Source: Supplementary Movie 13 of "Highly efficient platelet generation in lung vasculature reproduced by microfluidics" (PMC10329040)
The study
The authors study how megakaryocytes, the large precursor cells of platelets, give rise to platelets. They use mouse lungs perfused outside the body, a microfluidic chamber and imaging in living mice, and they test the actin regulator Tropomyosin 4 (TPM4).

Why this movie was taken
It belongs to the part that looks at megakaryocytes lacking TPM4 in the bone marrow, for comparison with wild-type mice. It is intravital two-photon microscopy of the skull (calvarium) marrow of anaesthetised Tpm4-/- mice. Cyan (may look whitish): megakaryocytes, their derivatives and platelets, labelled with intravenous anti-GPIX-AlexaFluor 488. Red: marrow vasculature, labelled with anti-CD105-AlexaFluor 546 (endothelial cell membranes) and AlexaFluor 546-labelled BSA, both intravenous. The file opens with a text card and includes separately labelled examples (the last frame is Example 5), so a change of example is a cut to another recording. White ovals and yellow arrowheads are marks added by the authors. Scale bar 50 µm. The frame interval is not known.

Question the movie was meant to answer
What shapes do Tpm4-/- megakaryocytes take in living bone marrow, where do they lie relative to the vessels, and do they change over time?

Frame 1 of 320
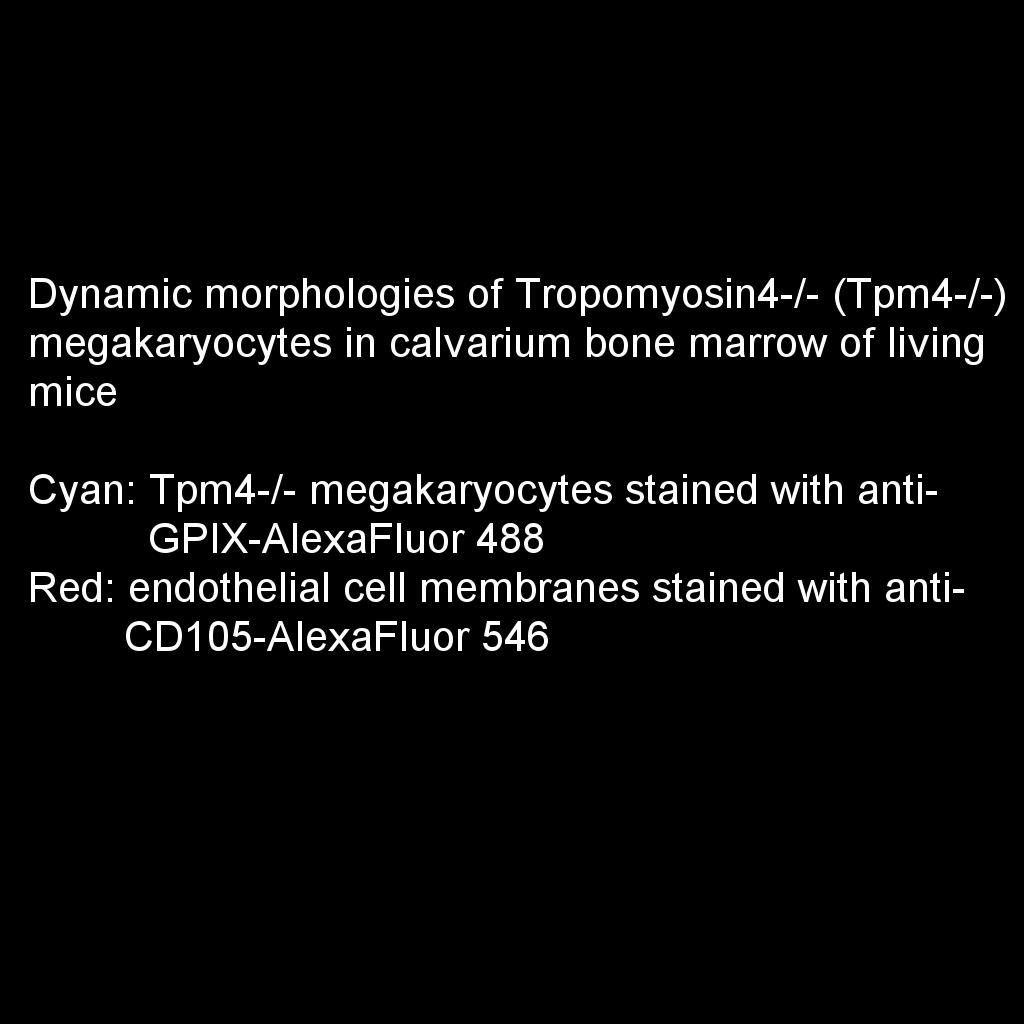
Megakaryocytes in the skull marrow are large polyploid cells that typically settle against sinusoids, the thin-walled venous vessels whose endothelium is the last barrier before the blood. From other work, a mature megakaryocyte stores a large internal membrane reserve, then pushes protrusions across that endothelium. In culture, sliding microtubule bundles lengthen thin proplatelets; in living mouse marrow, most cells were instead found to enter the sinusoid as large protrusions without such bundles, fed by fusion of the internal membrane with the surface (PMC6211653). Flowing blood is thought to pull and break the extensions, and large fragments or whole cells may finish dividing into platelets downstream, notably in the lung. Actin helps organise the membrane reserve and the contact with the vessel wall. Tropomyosin 4 copolymerises with a subset of actin filaments, and its loss gives fewer, larger platelets in mice and humans (PMC5330761).

Anti-GPIX marks the megakaryocyte lineage, part of the GPIb-IX-V receptor, so it labels both parent cells and released platelets; anti-CD105 outlines the endothelium. Together they can show whether Tpm4-/- cells still reach vessels, send out protrusions and change shape.

The opening card shows no tissue yet, so the state of these cells is unknown. It establishes only the genotype and that the mice are alive, meaning that any release would occur under real blood flow.

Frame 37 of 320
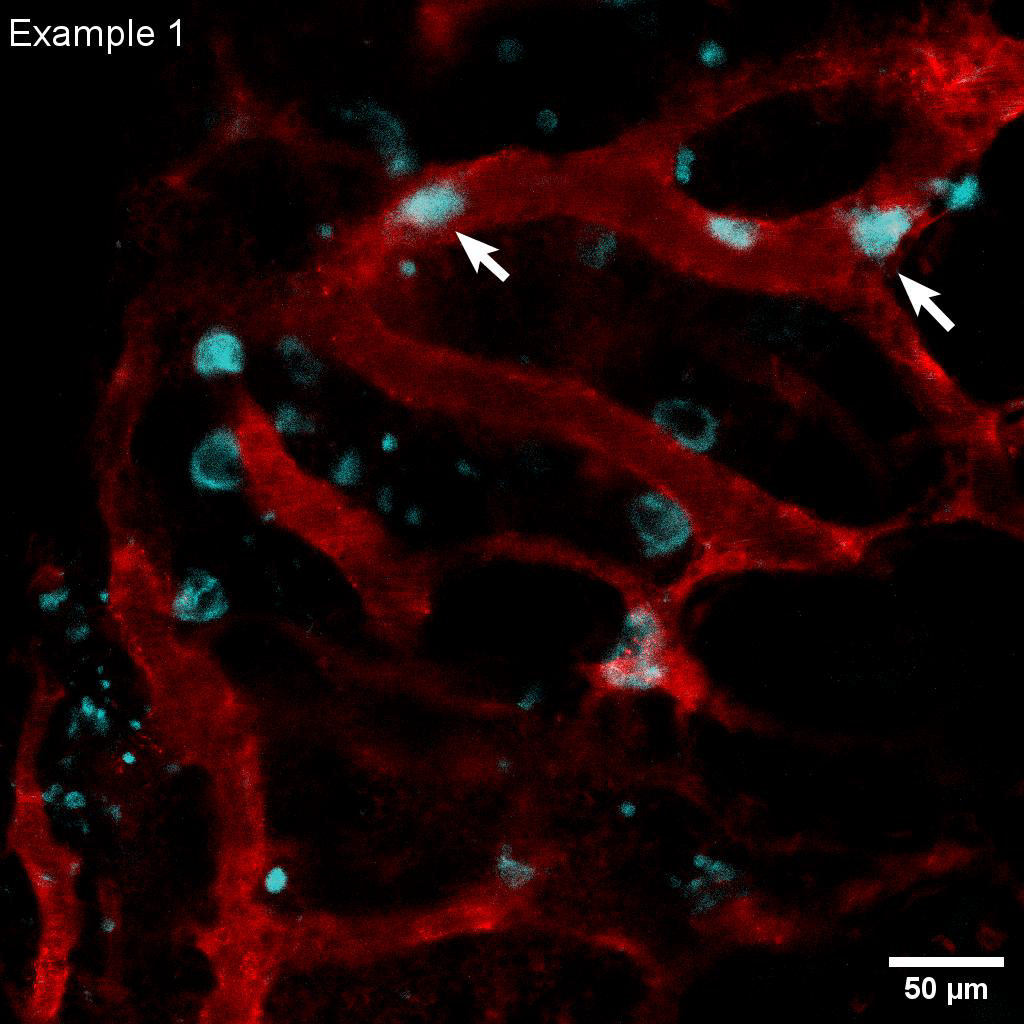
Tpm4-/- megakaryocytes still grow large and reach the vessels: many rounded cells, roughly 20-30 µm across, sit directly against sinusoids, so losing TPM4 does not abolish perivascular positioning here. Several carry GPIX as a rim or broad shell around a dark interior, probably because antibody reaches the surface and the connected internal membrane reserve but not the large lobed nucleus.

The two cells marked by the authors, and another between them, overlap the vessel signal. They may be entering or inside the lumen, which labelled BSA fills, but a cell pressed on the wall above or below could look the same in one optical plane.

No long, beaded proplatelet is evident. Small GPIX-positive bodies cluster in the marrow between vessels, especially beside one sinusoid; they could be fragments released outside the blood, or slices through larger cells. This first tissue view gives positions and shapes, not yet movement.

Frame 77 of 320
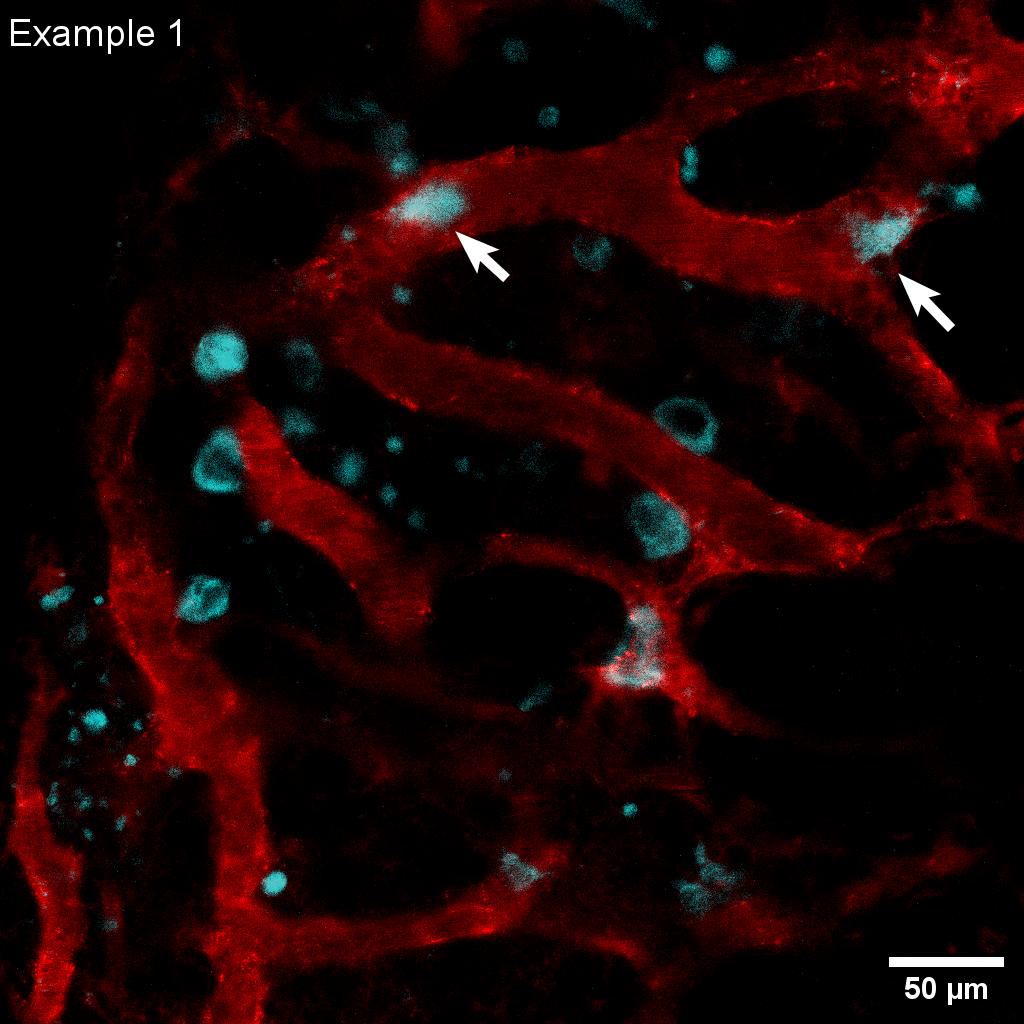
Blood flow probably carried one GPIX-positive body away whole. The unmarked cell between the two marked ones, about 23 µm long, sat still, then moved nearly 20 µm along the vessel wall, away from the branch, in a few frames (43-46), mostly in one step of about 13 µm. It rounded up to about 14 µm as it moved and was gone one frame later, while neighbouring cells stayed put. That favours the lumen for this body, either a small megakaryocyte or a large fragment that lost its hold on the wall. No tether or trail of pieces is visible, so detachment as one piece fits better than gradual proplatelet shedding, although its visible area halved during the slide, so a move out of the optical plane is possible.

The marked cells hold their places despite the flow, so they are probably anchored to the endothelium or wedged. The one at the branch point becomes more ragged in outline and loses roughly a quarter of its GPIX signal, whereas the other does not. Rounded perivascular megakaryocytes barely change, and none extends a long proplatelet. The small extravascular bodies rearrange slightly but remain in the marrow, which suggests they are not being cleared into blood.

Bright puncta accumulate along sinusoid walls, probably endothelium taking up the injected albumin or antibody.

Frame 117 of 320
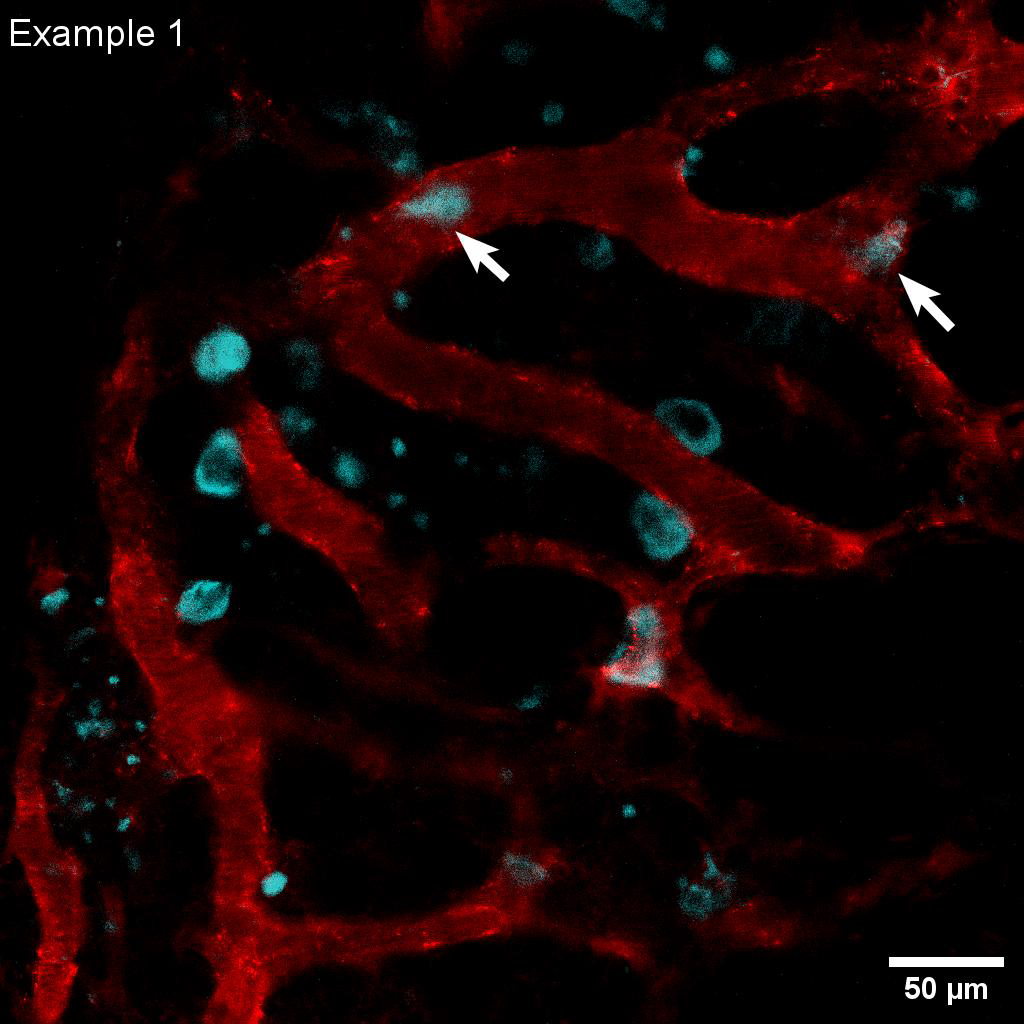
The marked megakaryocyte at the vessel branch is losing GPIX-positive material from this optical plane. Its ragged body, about 30 µm long at the start, dims and contracts gradually to a patch about 13 by 23 µm against the branch wall, and its signal falls by about 60% over this interval. Rounded perivascular neighbours keep their signal, so bleaching is unlikely. It may be shedding pieces into the blood too fast to be caught, in contrast to the abrupt loss of the earlier body. However, no tether or released fragment is visible, and two GPIX-positive bodies nearby also shrink, so a local change in focus or the cell sliding out of plane remains possible.

The other marked cell stays in place but also loses about a third of its signal and narrows at one end into a taper along the wall. Both luminal cells therefore fade while cells in the marrow do not, with the branch cell simply faster; a common cause, such as this vessel tilting in depth, would explain that as well as shedding. The cell filling the narrow junction holds its position, which fits wedging or firm adhesion.

Perivascular megakaryocytes keep their rounded shapes and send out no proplatelets. The small marrow bodies change shape and regroup without visibly entering a vessel.

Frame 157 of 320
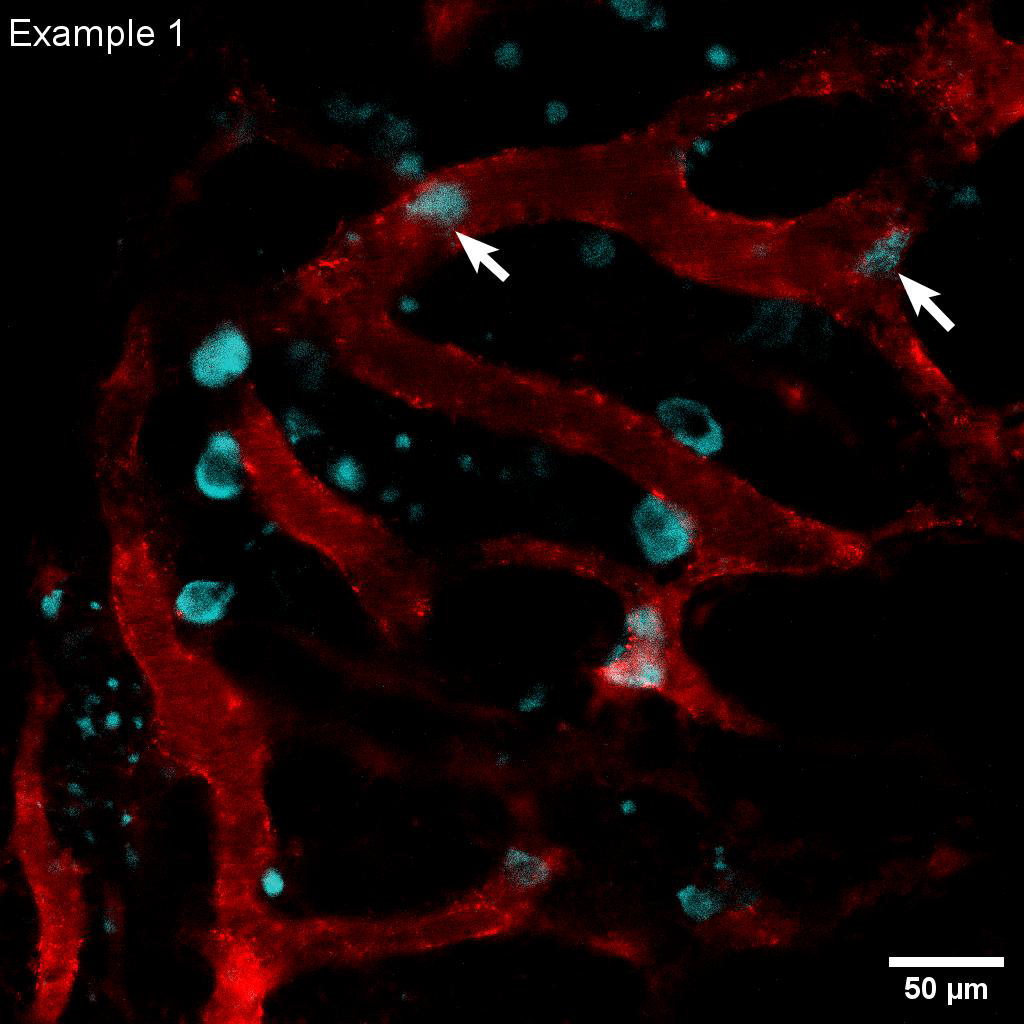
The two marked Tpm4-/- megakaryocytes remain held in the vessel and release nothing visible over this interval. The one at the branch fluctuates in brightness and outline around a patch about 23 µm long, but the trend is still downward, by about another quarter, so its loss has slowed rather than stopped. Brief recoveries are hard to reconcile with irreversible shedding alone; a shift in focus or the cell moving through the optical plane now looks at least as likely. The other marked cell keeps its tapered end, which shortens slightly as the body dims, so it neither rounds up fully nor draws out a process.

Perivascular megakaryocytes stay rounded and in contact with sinusoids. Some show less dark interior, probably because the plane cuts them at a slightly different depth. One ragged body in the deeper marrow becomes more compact, while a small piece beside it loses its visible connection and stays nearby. The small bodies beside the sinusoid regroup again without visibly entering the blood. So the small pieces are mobile while the large cells are nearly static, and no proplatelet elongation is seen.

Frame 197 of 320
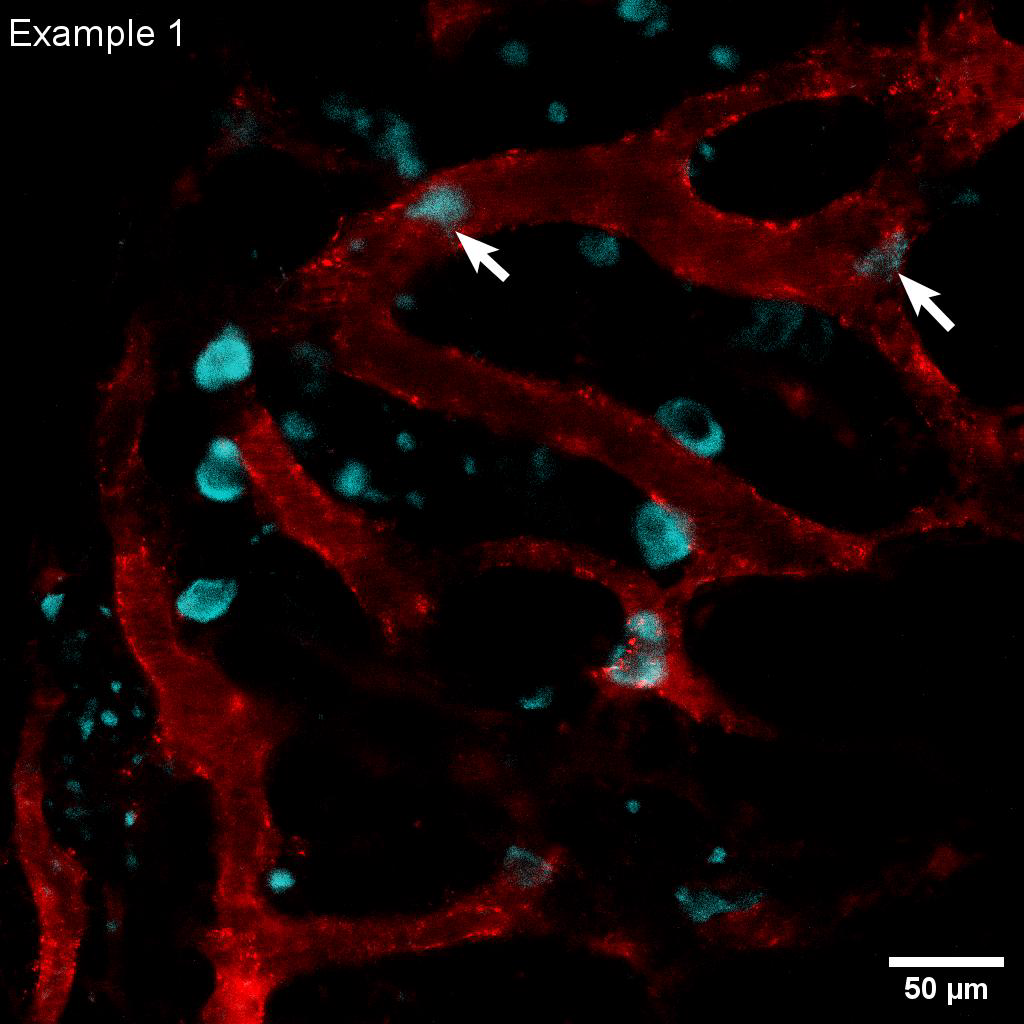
Most Tpm4-/- megakaryocytes still hold their positions and rounded shapes, and the clearest changes are in irregular GPIX-positive material. Outside the vessels, the ragged body in the deeper marrow, compact before, spreads into a flattened shape with a blunt arm along a vessel edge, nearly 40 µm long overall, and the small separate piece above it rounds up. Beside the upper sinusoid, separate patches give way to a brighter, more continuous strip about 30 µm long reaching the vessel wall. Both could be slow, actin-driven reshaping or short protrusions, but neither becomes a thin, beaded proplatelet. Faint rims also appear in a cell under the branch, so a small depth shift may be exposing more of existing cells.

Both marked cells stay in the vessel signal without visible release. The one at the branch dims again, by about a third, and is now only a faint, narrow patch, roughly a seventh of its original signal; since marrow cells keep or gain signal, either it has given up most of its material unseen or it is leaving the plane. The compact one keeps its tapered outline. The small marrow bodies remain clustered, with no visible entry into the blood.

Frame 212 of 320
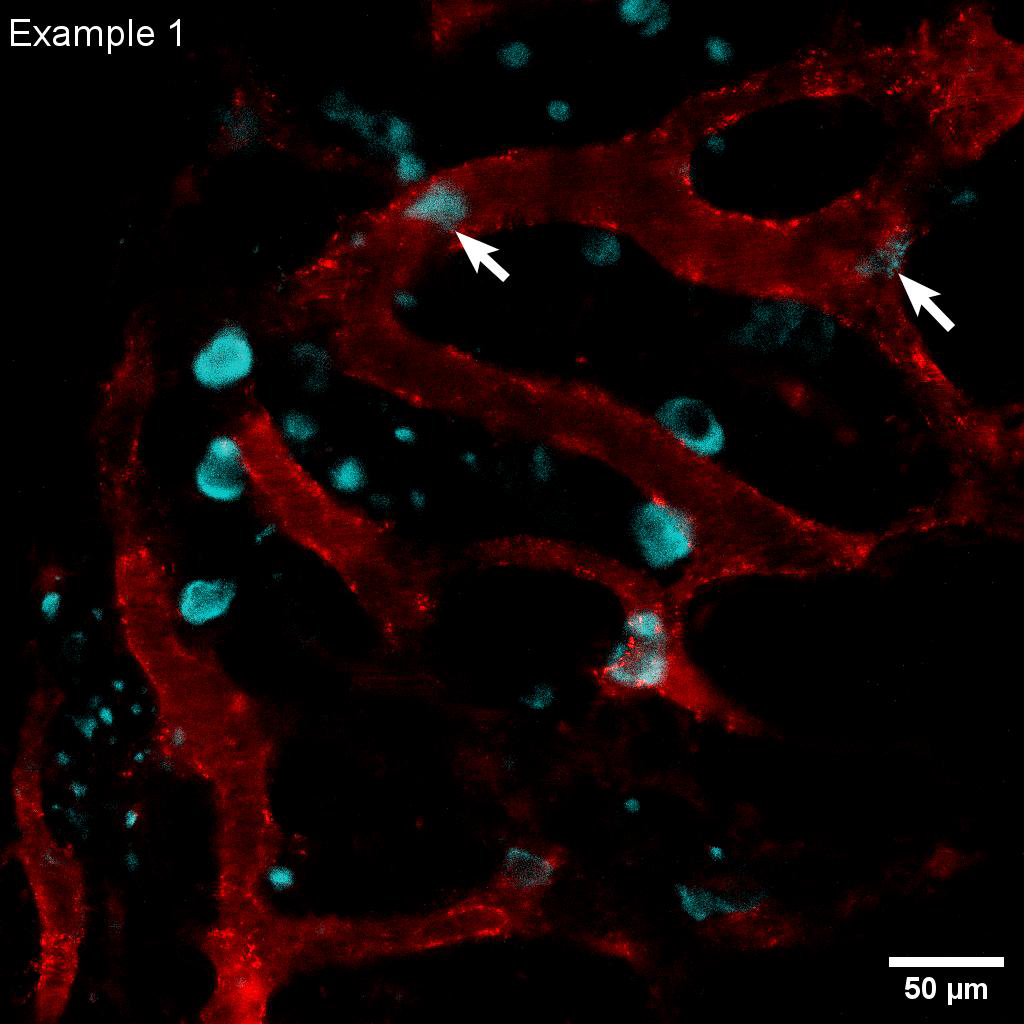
The large Tpm4-/- megakaryocytes remain essentially static, and both marked cells keep their positions against the flow, which again fits stable anchoring or wedging rather than active release; the branch cell is now little more than a faint remnant in this plane.

One suggestive change is in the GPIX-positive strip outside the upper sinusoid. Its vessel end rounds into a body about 10 µm wide, joined to the rest by a narrower neck, so the strip I called more continuous is becoming segmented again. This could be local constriction of a short, thick protrusion, or separate pieces shifting relative to each other. The rounded end lies almost opposite the compact marked cell, so the two may be parts of one cell spanning the endothelium, but no continuous bridge is visible.

The deeper marrow body keeps its flattened shape with a blunt arm and does not lengthen. The small bodies between the vessels regroup again. One of them, faint and for a time linked by a thin bridge to its neighbour, sits at the edge of the adjacent sinusoid; in the last frame it dims there and a similar body lies about 13 µm away, just inside the vessel edge. That could be a small piece slipping into the blood, but a platelet clump passing in the flow or overlap in depth would look the same in a single frame.

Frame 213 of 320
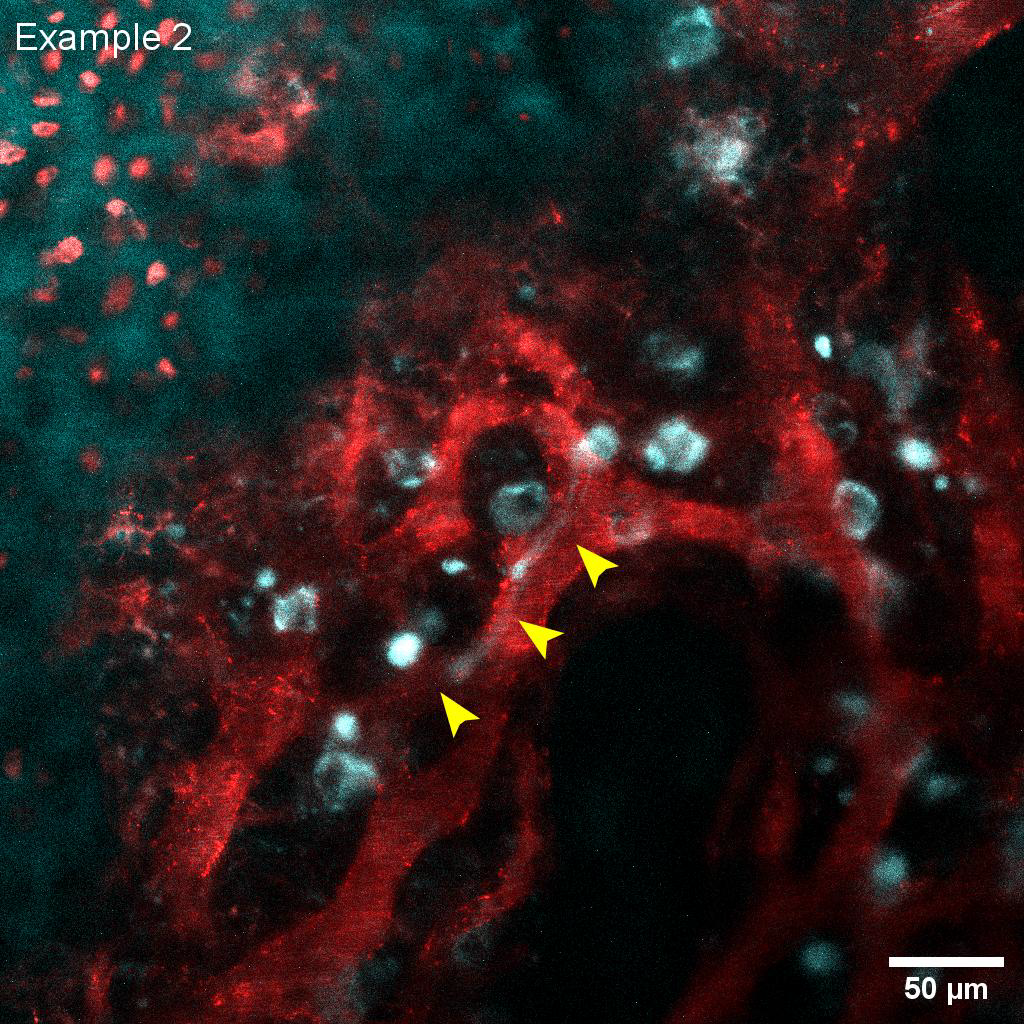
This is a cut to a different recording, where a Tpm4-/- megakaryocyte appears to have sent a long proplatelet-like process into a sinusoid. The arrowheads follow a thin GPIX-positive strand, about 100-110 µm long and only a few micrometres wide, running along the vessel from near a rounded cell at its junction. The strand has a brighter swelling midway and fades in places, so it could be one process dipping out of plane or several pieces in line. That cell is the likely parent, though a continuous join is not clear. Example 1 showed no such process, so that absence cannot be generalised to the genotype: TPM4 is evidently not essential for a process of this length. Microtubule sliding with pull from blood flow could produce it, but its growth was not seen.

Other megakaryocytes remain rounded beside the vessels, several with dark interiors. The diffuse signal in one corner is probably bone matrix rather than GPIX, with the small spots marking osteocytes or their lacunae.

